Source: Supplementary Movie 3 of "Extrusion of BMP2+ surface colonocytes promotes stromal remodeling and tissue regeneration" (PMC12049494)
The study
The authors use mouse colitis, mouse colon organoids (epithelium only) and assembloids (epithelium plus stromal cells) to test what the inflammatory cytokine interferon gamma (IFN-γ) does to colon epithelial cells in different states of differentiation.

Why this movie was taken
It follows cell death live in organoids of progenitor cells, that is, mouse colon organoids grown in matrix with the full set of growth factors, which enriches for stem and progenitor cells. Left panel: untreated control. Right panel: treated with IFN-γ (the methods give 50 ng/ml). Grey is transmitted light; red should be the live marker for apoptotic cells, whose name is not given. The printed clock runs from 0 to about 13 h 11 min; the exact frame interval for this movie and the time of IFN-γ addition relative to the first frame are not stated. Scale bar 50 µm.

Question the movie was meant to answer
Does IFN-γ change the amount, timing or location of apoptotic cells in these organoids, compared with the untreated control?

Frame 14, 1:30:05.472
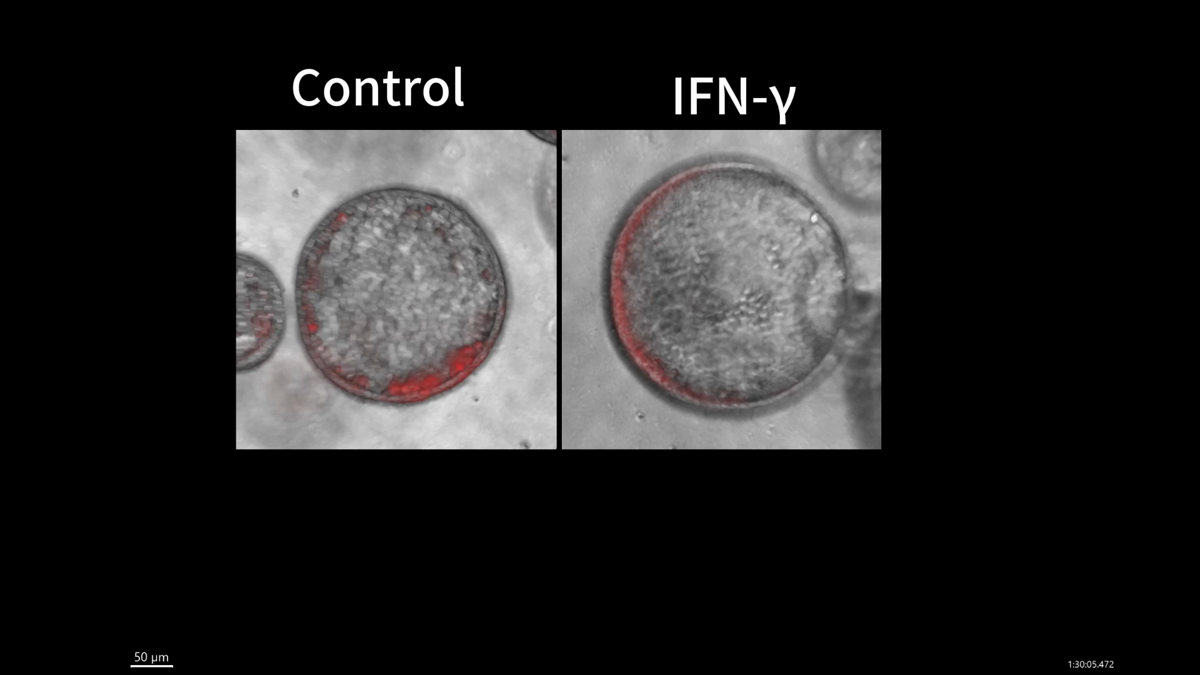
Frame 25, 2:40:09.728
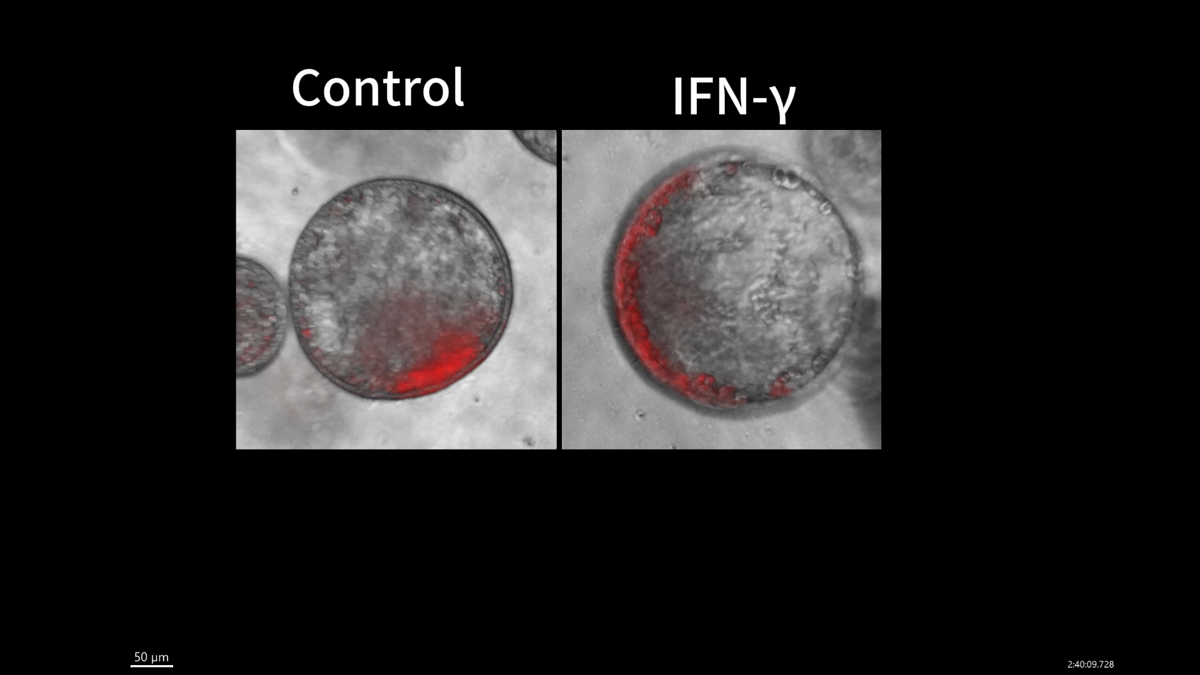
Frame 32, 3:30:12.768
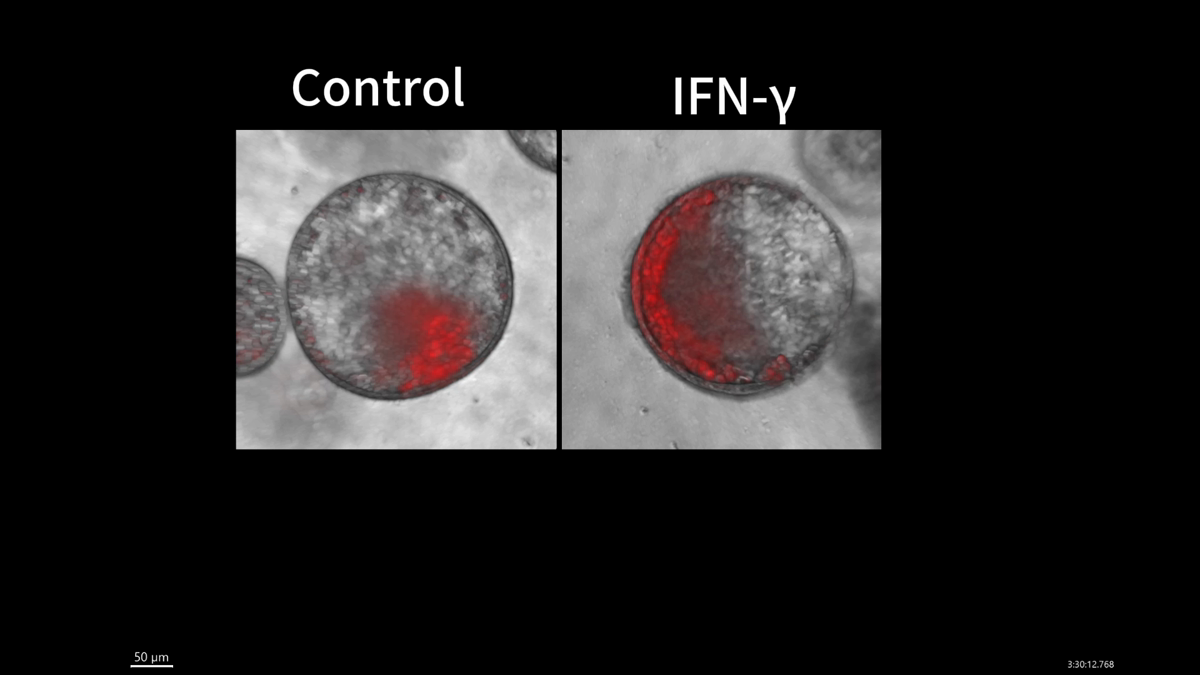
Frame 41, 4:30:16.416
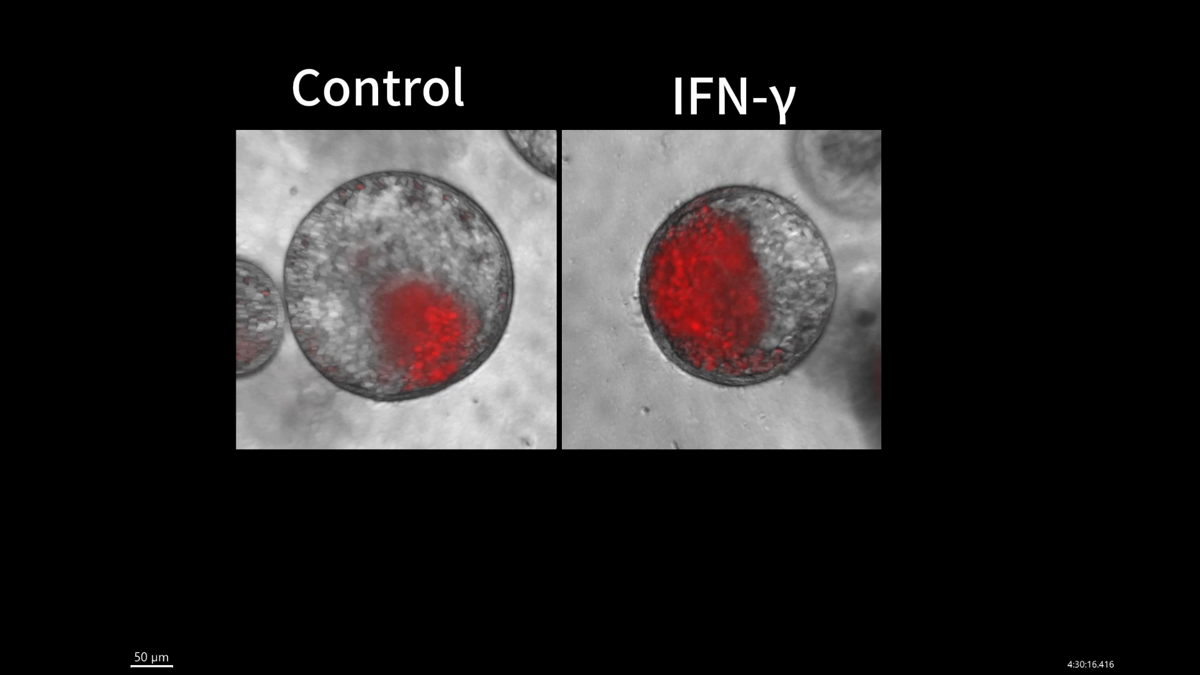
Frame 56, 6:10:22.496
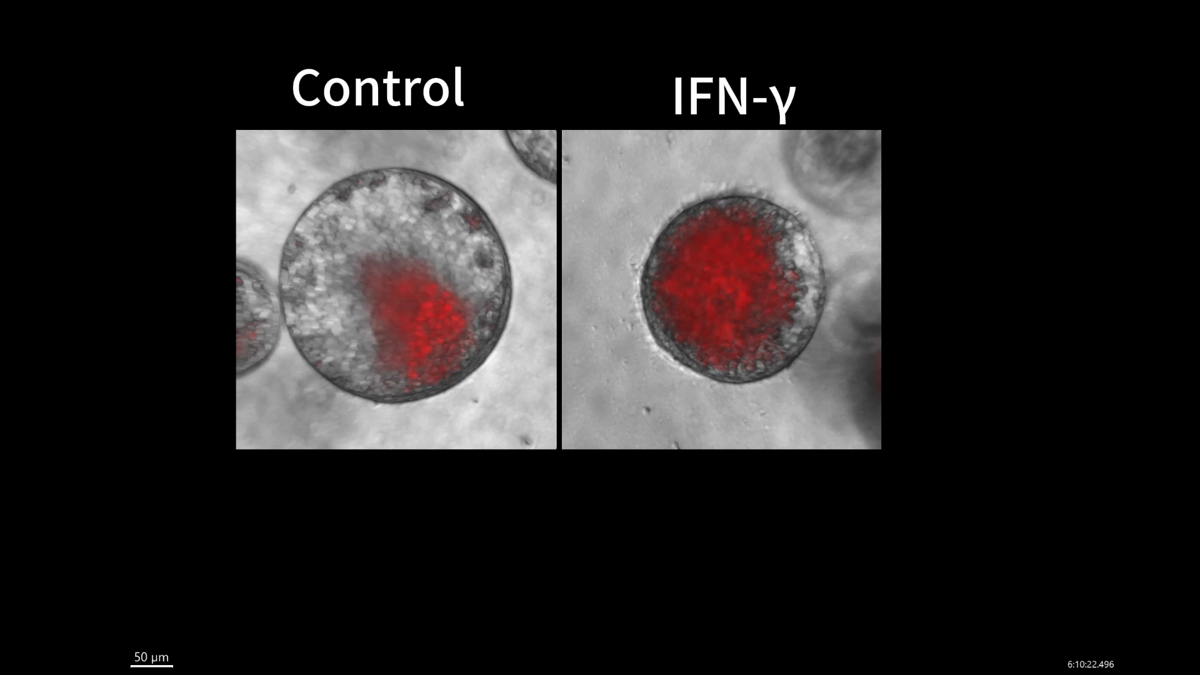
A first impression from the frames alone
Volume loss begins asymmetrically: the dying side pulls in first and leaves an outline behind. Seen: between frames 27 and 31 the marked wall moves in by roughly 10–15 µm, while the opposite wall hardly moves against stationary matrix debris. The spared side then moves in during frames 31–38. A faint ragged outline remains outside the dying side. Established: a simple leak in a freely suspended, uniform shell should shrink it roughly evenly. Inference: the dying sector may have lost its basal hold on matrix, or contracted actively in a collective extrusion, while the spared side stayed anchored, perhaps to the adjacent dark body. The remnant could be basement membrane or matrix left when cells detached. Loss of basal adhesion would be a distinct route to failure from junction opening.

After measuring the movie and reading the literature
Dying cyst deflates all round, with trailing flap
In one interferon-treated colon cyst, all measurable sides began to shrink within about 10-20 minutes of each other, with only mild unevenness, and a faint patch of outline at the dying pole trailed behind the wall before rejoining it.

This is one event in one cyst. Its cause, the identity of the outline and its repeatability cannot be tested with these movies.

The first reader saw the IFN-γ cyst deflate from its dying side while the opposite wall stayed put, leaving an outline behind. The outline is there. A still opposite wall is not.

The file holds 80 distinct images about 10 minutes apart. Between frames 29 and 31, all 15 sectors tracked moved inward: 6-8.5 px on the right, 7.5-12 px elsewhere (1 px is about 1.16 µm). Edge measurements and kymographs agree. A fitted circle falls from radius 134 to 108 px between frames 28 and 34. Its centre moves 0.5-3 px in the main step, whereas a synthetic shrink pinned at the right wall was read as 12.5 px; that control failed for a larger step.

Some measurements lean the other way. The right starts up to one frame late and retreats less in total (about 19-22.5 px against 22.5-28.5). The wall under the flap retreats most once moving, though the dying pole is also among the last to start. So the shrinkage is mildly uneven, perhaps because of the dark neighbouring body. An earlier rightward slide at constant radius and a blurred rim on the left, top and bottom probably exaggerated the impression.

The matrix was not stationary: 14 of 16 specks moved inward at least 2 px. On the dying side this was 4-15 px at 128-161 degrees and 6 px at 233, which argues against detachment of the whole sector. At 169 and 208-222 degrees it was only 1-2 px, so local weakening near the pole is not excluded.

The outline is a shallow flap at about 155-205 degrees, inside the apoptotic sector. It stands 7-9 px out at frame 31 at five thresholds and about 1 px or less at frame 41. The best reading is a basement membrane or matrix layer that briefly parted from the wall; an out-of-focus bulge is the main rival. Pressure loss by leak is inferred, not shown.

Neither other movie contains a comparable deflation. The paper plots shed apoptotic cells for this experiment and smaller IFN-γ organoids at 48 h (Fig. 5a), not the collapse. All six main figures were checked. Sudden lumen collapse after permeabilisation is known in pancreatic organoids. Only the flap is left as possibly new, with n = 1 and a limited search.

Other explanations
1. Dying sector loses basal hold across its width and pulls in first: 10%. For: largest retreat at 170 deg once moving, small matrix shift at 169 and 208-222 deg. Against: simultaneous onset, pole among the last to start, matrix drawn in at 128-161 and 233 deg.
2. Partial anchoring or obstruction on the right by the neighbouring dark body: 35% as a contributor. For: right lags and totals less. Against: right wall still moves 6-8 px in the first full step. 0-15 deg is hidden and untested.
3. Translation and focus change as contributors to the impression: 60%. For: rightward shift at constant radius before collapse, rim that sharpens. Not the whole story: radius falls 19%.
4. Flap is out-of-focus wall at another height: 30%. Untestable in one plane.
5. Active contraction of the dying sector: 7%. No myosin label; unmarked sides move at the same time.
6. Drift or compression artefact: under 2%. Background shift 0.2 px or less in the upper-left window through frame 38.

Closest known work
Nearest opened: PMC12807866 (passages). Pancreatic spherical organoids lose lumen area sharply when junctions are made permeable; laser puncture lowers lumen volume. Same: abrupt deflation of a pressurised organoid in matrix. Differs: tissue, trigger, no trailing outline in the passages read. Left as new: only the transient flap at the dying pole, n = 1.
PMC6985252 (passages): IFN-γ plus TNF-α kill primary human colon organoids, imaged by transmitted light. Differs: IFN-γ alone killed little (HT-29 cells); no contour or matrix tracking in the passages read.
PMC8419000 (inflation-collapse of intestinal organoids): title only, not openable, may be closer.
PMC9079111: abstract only, dye-entry assay. Other searches found no description of such a flap; limited search.

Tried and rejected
Phase correlation failed in two of three background windows. Coarse template matching mixed wall with debris, replaced by small-patch tracking. Threshold 0.6 circle fits poor before collapse. Dark-line picking at 6-12 deg confounded by the dark body. First scale-bar search failed. Synthetic shrink to 0.806 was not recovered by the fit, pinned or concentric, so the large-step control is void.

